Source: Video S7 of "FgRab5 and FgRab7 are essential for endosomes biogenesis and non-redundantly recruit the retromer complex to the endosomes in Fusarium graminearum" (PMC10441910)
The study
The authors use gene deletion mutants and laser confocal microscopy to examine how Rab GTPases, small proteins that regulate vesicle trafficking, relate to the retromer complex in the wheat head blight fungus Fusarium graminearum. Retromer sorts cargo proteins from endosomes back to the trans-Golgi network.

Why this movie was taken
It is one of eight time-lapse movies of two GFP-tagged retromer subunits, FgVps17 and FgVps35, each filmed in the wild type and in three Rab deletion mutants. This one shows a living hypha of the ΔFgrab5A mutant, which lacks the Rab GTPase FgRab5A. Green is FgVps35-GFP, the central subunit of retromer's cargo-selective part. There is one panel and one colour; the methods say images are single focal planes unless noted otherwise. The 61 frames are about 1 s apart, and the printed clock runs from 0 to 58.7 s. Scale bar 10 µm.

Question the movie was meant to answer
How is FgVps35-GFP distributed in hyphae lacking FgRab5A, and how does the signal behave over about a minute?

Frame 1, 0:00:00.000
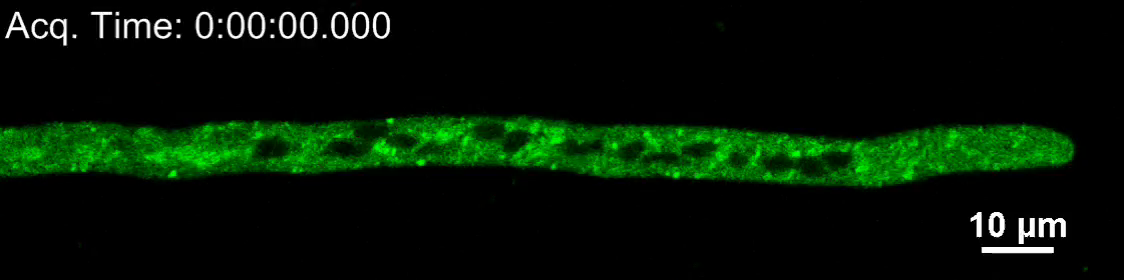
This living hyphal tip of *Fusarium graminearum* grows at its apex and depends on membrane traffic along its length. Retromer is part of that traffic: FgVps35, with Vps26 and Vps29, binds cargo receptors on endosomes, and the complex returns them to the trans-Golgi network instead of letting them go on to the vacuole. In yeast and animal cells, Rab5 promotes PI3P production on early endosomes and prepares for Rab7, and these two signals help bring retromer to the membrane. Deleting FgRab5A therefore tests whether FgVps35 can still find endosomes, and whether those endosomes still move. *Fusarium* has a second Rab5, FgRab5B, which might partly compensate.

At time zero, much of FgVps35-GFP appears to be in the cytosol, filling the hypha to its tip as a grainy haze. Some is concentrated in small puncta, several close to the cell edge, which are probably endosomes still carrying retromer. Membrane association thus seems to be retained at least in part, but without the wild type beside it I cannot say how much is lost. Behind an apical region of roughly 30 µm, oval compartments a few micrometres long exclude the protein; they could be nuclei or vacuoles, and no marker here distinguishes them. One frame cannot show whether the puncta move.

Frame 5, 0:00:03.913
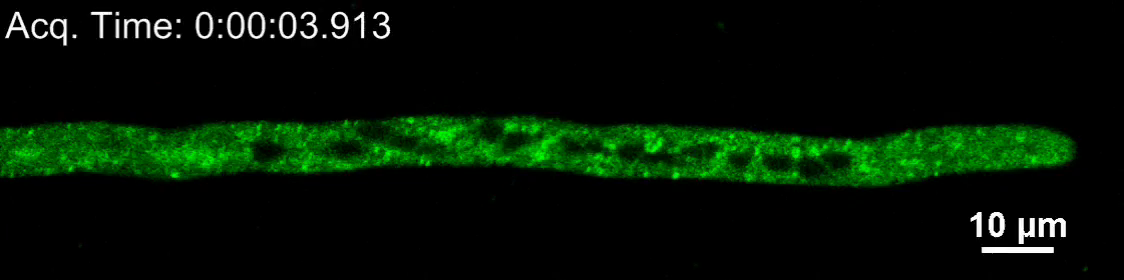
The endosomes that still hold FgVps35 are not frozen in the mutant: the pattern of puncta changes from second to second. A bright punctum at the cell edge, beside one of the excluded compartments, is there for the first two frames and gone by about 2 s. The cluster between neighbouring compartments loosens and regroups over the same few seconds, while another edge punctum, farther back from the tip, stays almost in place. FgVps35 therefore marks both mobile and nearly stationary structures.

I cannot follow any punctum on a long run. In other filamentous fungi, motors carry early endosomes along microtubules at about 2–3 µm/s, so such a carrier could jump too far between frames to be recognised. Puncta that vanish may have left the single focal plane or, less testably here, released their retromer.

The cytosolic haze persists, and the excluded compartments largely keep their places with slight changes in outline, so bulk cytoplasmic flow does not explain the changing puncta.

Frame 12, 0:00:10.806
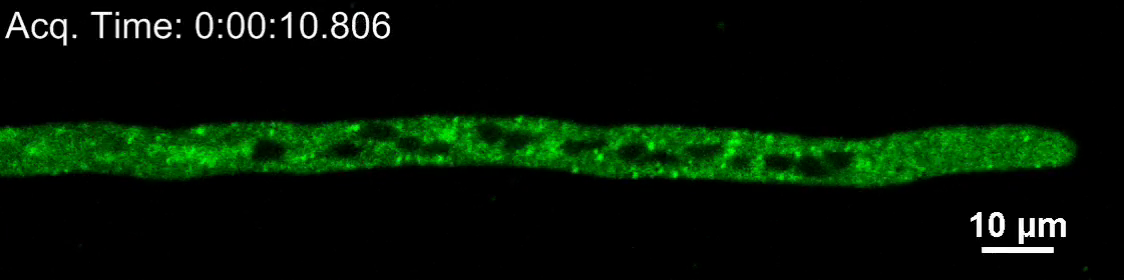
FgVps35-bearing membranes in the mutant turn over at very different rates: some clusters gather and separate within seconds while other foci stay put. Between the two rearmost excluded compartments, a group of puncta is brightest at about 5–6 s, breaks into separate spots by 9–10 s and has largely dispersed by 10.8 s. Just tipward of the second compartment, the protein forms a curved, partly ring-like patch about 2 µm across, seen at about 5 s and again near 8 s, then lost. This could be several endosomes pressed together or FgVps35 on the rim of a larger endosome or small vacuole; a single plane cannot separate these.

By contrast, two cortical puncta beside the tipward half of the chain stay within about 0.5 µm of their places throughout. The cortical punctum well behind the chain holds still to about 6 s; a similar one then sits almost 2 µm tipward from about 8 to 10 s and is dim at 10.8 s. If they are one endosome, it made a short hop, but its identity is uncertain.

The excluded compartments shift little and the apical haze persists, so local endosome movement or retromer exchange explains the changes better than bulk flow.

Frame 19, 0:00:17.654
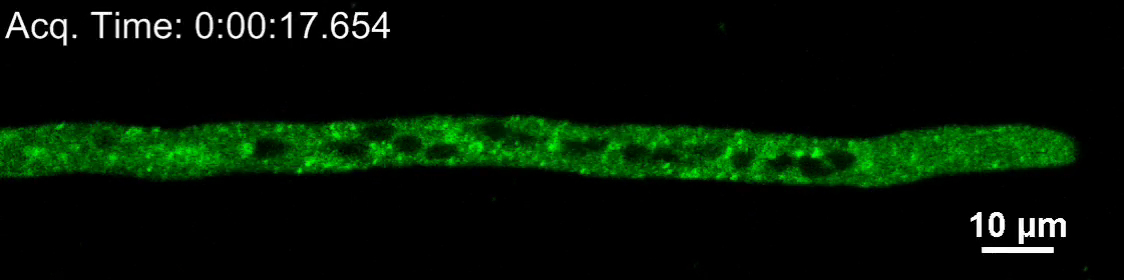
An endosome-like punctum in the mutant keeps its FgVps35 for several seconds, so retromer-positive membranes can be fairly long-lived without FgRab5A. At the cell edge just behind the rearmost excluded compartment, it is bright from about 11.8 to 16.7 s, creeps roughly 1 µm tipward, mostly in the last second or two, and has faded at 17.7 s. At about 0.2 µm/s on average this is far slower than the microtubule runs of early endosomes in other fungi, and looks more like tethering or confined drift. Its fading could mean a fast departure, a move out of the plane, or release of retromer.

FgVps35 also returns to one spot on the rear flank of that compartment: a patch is there in several frames of this interval and is compact, under 2 µm, at 17.7 s. In the related fungus *Magnaporthe oryzae*, MoVps35 puncta lie at or near the vacuolar membrane (PMC4686016), so if these compartments are vacuoles, a recurring patch on the flank would fit. A cluster and a larger endosome still cannot be told apart.

The compartments nearer the tip change profile modestly, with puncta lodged between them. The apical haze shows no sign of FgVps35 shifting wholesale onto membranes.

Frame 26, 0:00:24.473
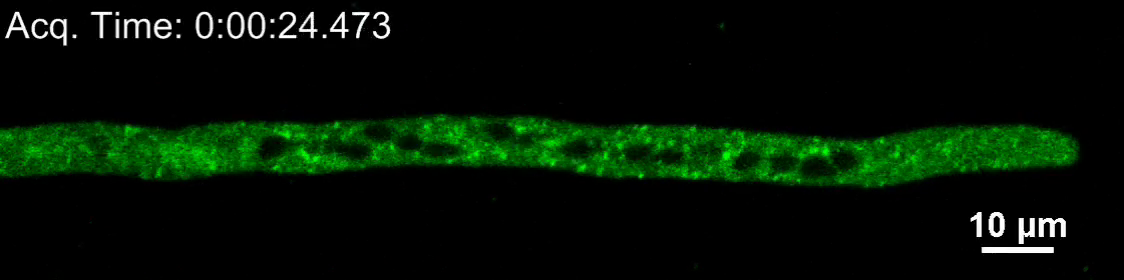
FgVps35 gathers at a lasting site in the mutant: in the notch between the two tipmost excluded compartments, a few bright puncta strengthen at about 17–18 s and stay clustered through 24.5 s, rearranging but not dispersing. Puncta wedged between such compartments fit endosomes docked on, or crowded against, organelles that are probably vacuoles; no marker here tests that.

Elsewhere clusters are briefer. Where three compartments lie close together, behind the middle of the chain, a tight group at 17.7 s stays recognisable to about 22.5 s and is mostly diffuse by 24.5 s. Nearby, a compact cluster becomes an oblique streak about 2–3 µm long at 18.6 s and separate spots at 19.6 s; retromer can act on tubules, but a one-frame streak could equally be neighbouring endosomes or one moving during the scan. An edge punctum appears about 1.5 µm farther from the tip between 17.7 and 18.6 s, then stays there, which suggests a short motor-driven hop if it is one endosome.

Well behind the chain, another small excluded compartment has come into view and moves slightly away from the tip, so these organelles are not fixed. The apical haze persists.

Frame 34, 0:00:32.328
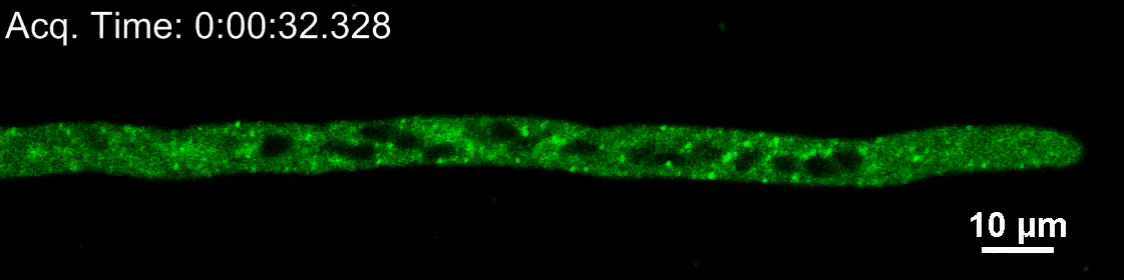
The mutant hypha is growing while FgVps35-bearing membranes line up and scatter inside it: the apex advances about 0.5 µm in this interval, roughly 1 µm since the start, while the bends of the wall behind it stay in place, so this is extension rather than drift of the whole cell.

Just tipward of the rearmost compartment of the main chain, a cluster draws out into an oblique file about 4–5 µm long, reaching the cell edge at 25.5 s, and is a loose patch by 27.4 s. At 31.4 s puncta form a column spanning most of the hypha's width in the same gap, gone a second later. Endosomes on a shared track could align this way, but one-frame lines could also be chance alignments or objects moving during the scan. Near the middle of the chain, two elongated bright clusters appear at 27.4 s and last about 2 s.

The puncta in the notch between the two tipmost compartments outlast all of these, remaining clustered throughout. Several tipward compartments shift tipward and lengthen in profile, while the small one behind the chain creeps the other way, so the organelles do not move as one stream. The apical haze persists.

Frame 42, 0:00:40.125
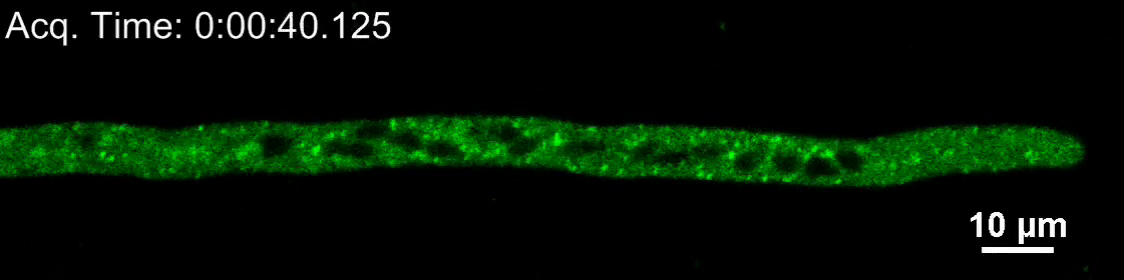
A cortical FgVps35 focus in the mutant persists through this 8 s interval near the middle of the chain of excluded compartments. Its brightest point wanders over about 2 µm and ends roughly 1–1.5 µm farther from the tip, while neighbouring compartments hardly shift, so bulk flow is an unlikely cause. With several puncta close together and the focus dim at about 34 s, a small cluster exchanging members is at least as likely as one tethered endosome.

The cluster in the notch between the two tipmost compartments is also still there, somewhat weaker at 33–34 s and bright again by 37 s. A site can thus keep its place while its FgVps35 content rises and falls.

Other membranes turn over faster. Just tipward of the cortical focus, a patch is brightest at 35.3 s, is replaced by a curved string of puncta beside a compartment at 37.2 s, and has largely dispersed by 40.1 s. A nearly fixed punctum at the opposite edge fades after about 36 s.

Two adjacent compartments look joined, then separate at 36–37 s, then joined again; slight deformation or focal shift is likelier than real fusion and fission. The apical haze persists.

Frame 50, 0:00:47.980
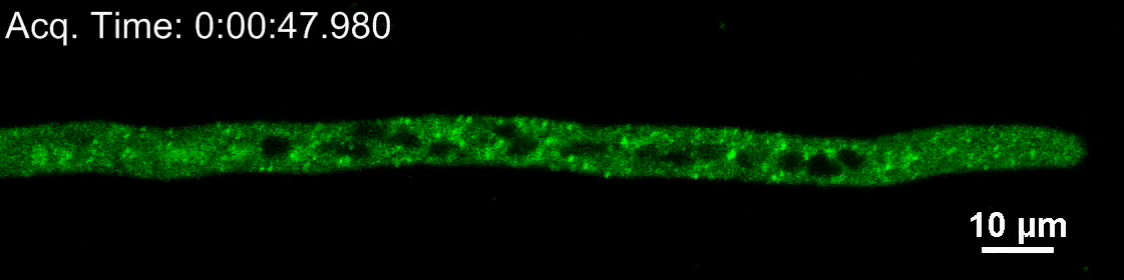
FgVps35-bearing membranes in the mutant again show both quick regrouping and long-lived puncta. In the gap just tipward of the rearmost compartment of the main chain, a compact cluster lasts from 40.1 to 41.1 s and has dispersed by 43.1 s. Puncta then form a rough column across the gap at 44.0 s, loosen, and end as a rounded patch just over 1 µm across beside that compartment. The compartment itself stays put, so endosomes moving within this cytoplasm, or exchanging retromer, explain the turnover better than flow.

In the tipward half of the chain, by contrast, one bright punctum beside a compartment can be followed in every frame from 43.1 s to the end of the interval. It moves less than 1 µm away from the tip, below 0.2 µm/s, as expected for an endosome held near an organelle. The cluster in the notch between the two tipmost compartments also remains.

The elongated compartment beside the first gap shortens in profile by about 44–45 s, and faint specks later cross it. It has probably tilted or shifted through the focal plane, with endosomes passing over it; fragmentation is not shown.

The apical haze persists, so FgVps35's balance between cytosol and membranes shows no obvious change.

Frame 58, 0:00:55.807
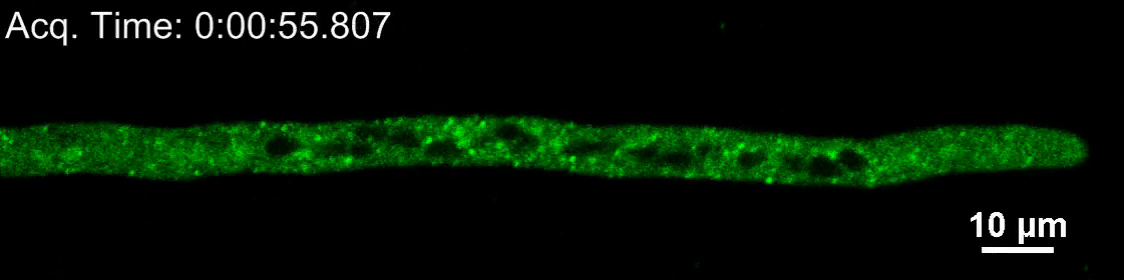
The FgVps35-bearing membranes in the mutant hold a gathering site that outlives its own changes of shape. In the gap between two excluded compartments in the rear half of the chain, where FgVps35 has been enriched since the start, it is a loose group of puncta at first, broad at 50.9 s, a compact column at 52.9 s and an irregular patch by 55.8 s. Its shape changes while its place does not, as expected if endosomes enter and leave a crowded or tethering site, though one larger structure changing shape is possible. The cluster between the two tipmost compartments persists in the same way.

The single punctum beside a compartment in the tipward half stays bright to about 52 s, slipping slowly inward and away from the tip, then dims. A cortical punctum near the rear site persists from about 51.9 to 54.8 s, then fades. In the narrow bridge between the two compartments just behind that site, a punctum lies low at 49–51 s and about 1.5 µm across the hypha at 54.8–55.8 s. That could be slow transport, or a different endosome.

The main compartments and apical haze show little change in this interval, so there is still no wholesale gain or loss of FgVps35 on membranes.

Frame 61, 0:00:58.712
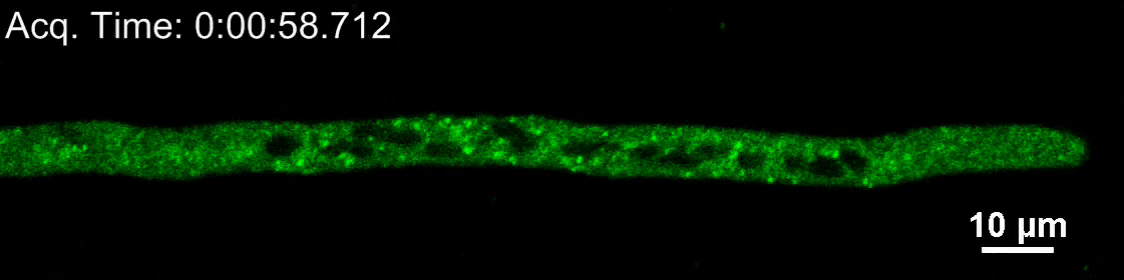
FgVps35-bearing membranes in the mutant are still moving and regrouping as the minute ends. One punctum, tipward of the rearmost compartment of the main chain and beside the next, can be followed through all four frames as it creeps about 1 µm tipward and inward. At roughly 0.4 µm/s, it again looks more like slow or confined movement than a long microtubule run, though fast runs could be missed at this frame rate. On the rearmost compartment's tipward flank, diffuse FgVps35 condenses into a wedge at 57.7 s and separates into puncta a second later, while a patch nearby changes shape in place. The persistent gathering site remains enriched but loosens at the end.

Across the minute, then, some FgVps35 stays on probably endosomal membranes without FgRab5A, mobile over short distances. The total signal falls by about a fifth, nearly evenly along the hypha, which is probably bleaching; puncta and haze dim together, so no transfer between them is shown. The apex has advanced about 1.6 µm, so this happens in a growing cell. FgRab5B could help sustain the recruitment, but that is a guess. Whether membrane association or motility is reduced cannot be judged from this hypha alone.

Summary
Retromer cycles between cytosol and endosomes, where FgVps35 helps collect cargo for return to the trans-Golgi network. In other organisms Rab5, through PI3P and Rab7, prepares endosomes to receive it. In this ΔFgrab5A hypha, FgVps35-GFP stayed both as a cytosolic haze reaching the tip and as puncta, probably endosomes, concentrated among the excluded compartments and at the cell edge. Some clusters formed and dispersed within seconds (about 5–11 s, 25–32 s, 40–48 s). Others lasted: a cluster between the two tipmost compartments from about 18 s to the end, and a site in the rear half of the chain throughout. About two fifths of bright puncta detections belong to runs of five or more frames, most with little net movement. Puncta that could be followed crept at about 0.1–0.4 µm/s, and I followed no long fast run. The signal dimmed by about a fifth, nearly evenly, probably by bleaching, with no visible transfer between haze and puncta. The tip grew about 1.6 µm while the bends of the wall stayed still.

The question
The movie answers it partly. Without FgRab5A some FgVps35 remains in puncta against an abundant diffuse pool, as at 0, 10.8, 32.3, 48.0 and 58.7 s. Against the paper's other FgVps35-GFP movies, this hypha lies between extremes: compact puncta carry about a third of the signal in the wild type, about 15% here and in ΔFgrab5B, and about 8% in the nearly diffuse ΔFgrab7. That suggests that losing FgRab5A reduces membrane association but does not abolish it. It is one hypha each, at different magnification and display, so the size of the loss is uncertain. In *Magnaporthe oryzae*, MoVps35 likewise becomes cytosolic without the Rab7 homologue MoYpt7 (PMC7814966).

The puncta are dynamic but mostly local. Neither this movie nor the wild type shows a distinct group of puncta jumping 2–3 µm between frames, so no motility defect is shown; one plane per second would blur or miss runs of varied speed.

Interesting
Bright puncta are several times sparser inside the apical cytoplasm than among the excluded compartments, and also sparse behind the chain, where FgVps35 forms a broad diffuse patch instead. Nearness to the compartments, not distance from the tip, may therefore set the pattern. In *M. oryzae*, MoVps35 puncta lie at or near vacuolar membranes and late endosomes (PMC4686016). The compartments are smaller and rounder in the ΔFgrab7 movie, which fits vacuoles, since losing the Rab7 activator FgMon1 fragments vacuoles (PMC4674805). Confidence is high for the apical pattern, moderate for the rear, low to moderate for vacuoles. Test with a vacuole dye and FgRab7 marker.

The compartments do not move as one stream. Those in the tipward half advance about 1–2.5 µm, keeping the nearest one near 31 µm from the tip; those in the middle shift less; and a small one that comes into view behind the chain at about 18 s moves about 5 µm the other way. Organelles may be carried individually. Confidence is moderate for the movement, low for the cause. Test with microtubule depolymerisation.

Long-lived foci sit between compartments or at the cortex while neighbours scatter. They could be contact or tethering sites, crowding, or slow late endosomes. Confidence is moderate for persistence, low for identity. Test with faster imaging and photobleaching of single foci, to separate retromer exchange from endosome arrival.

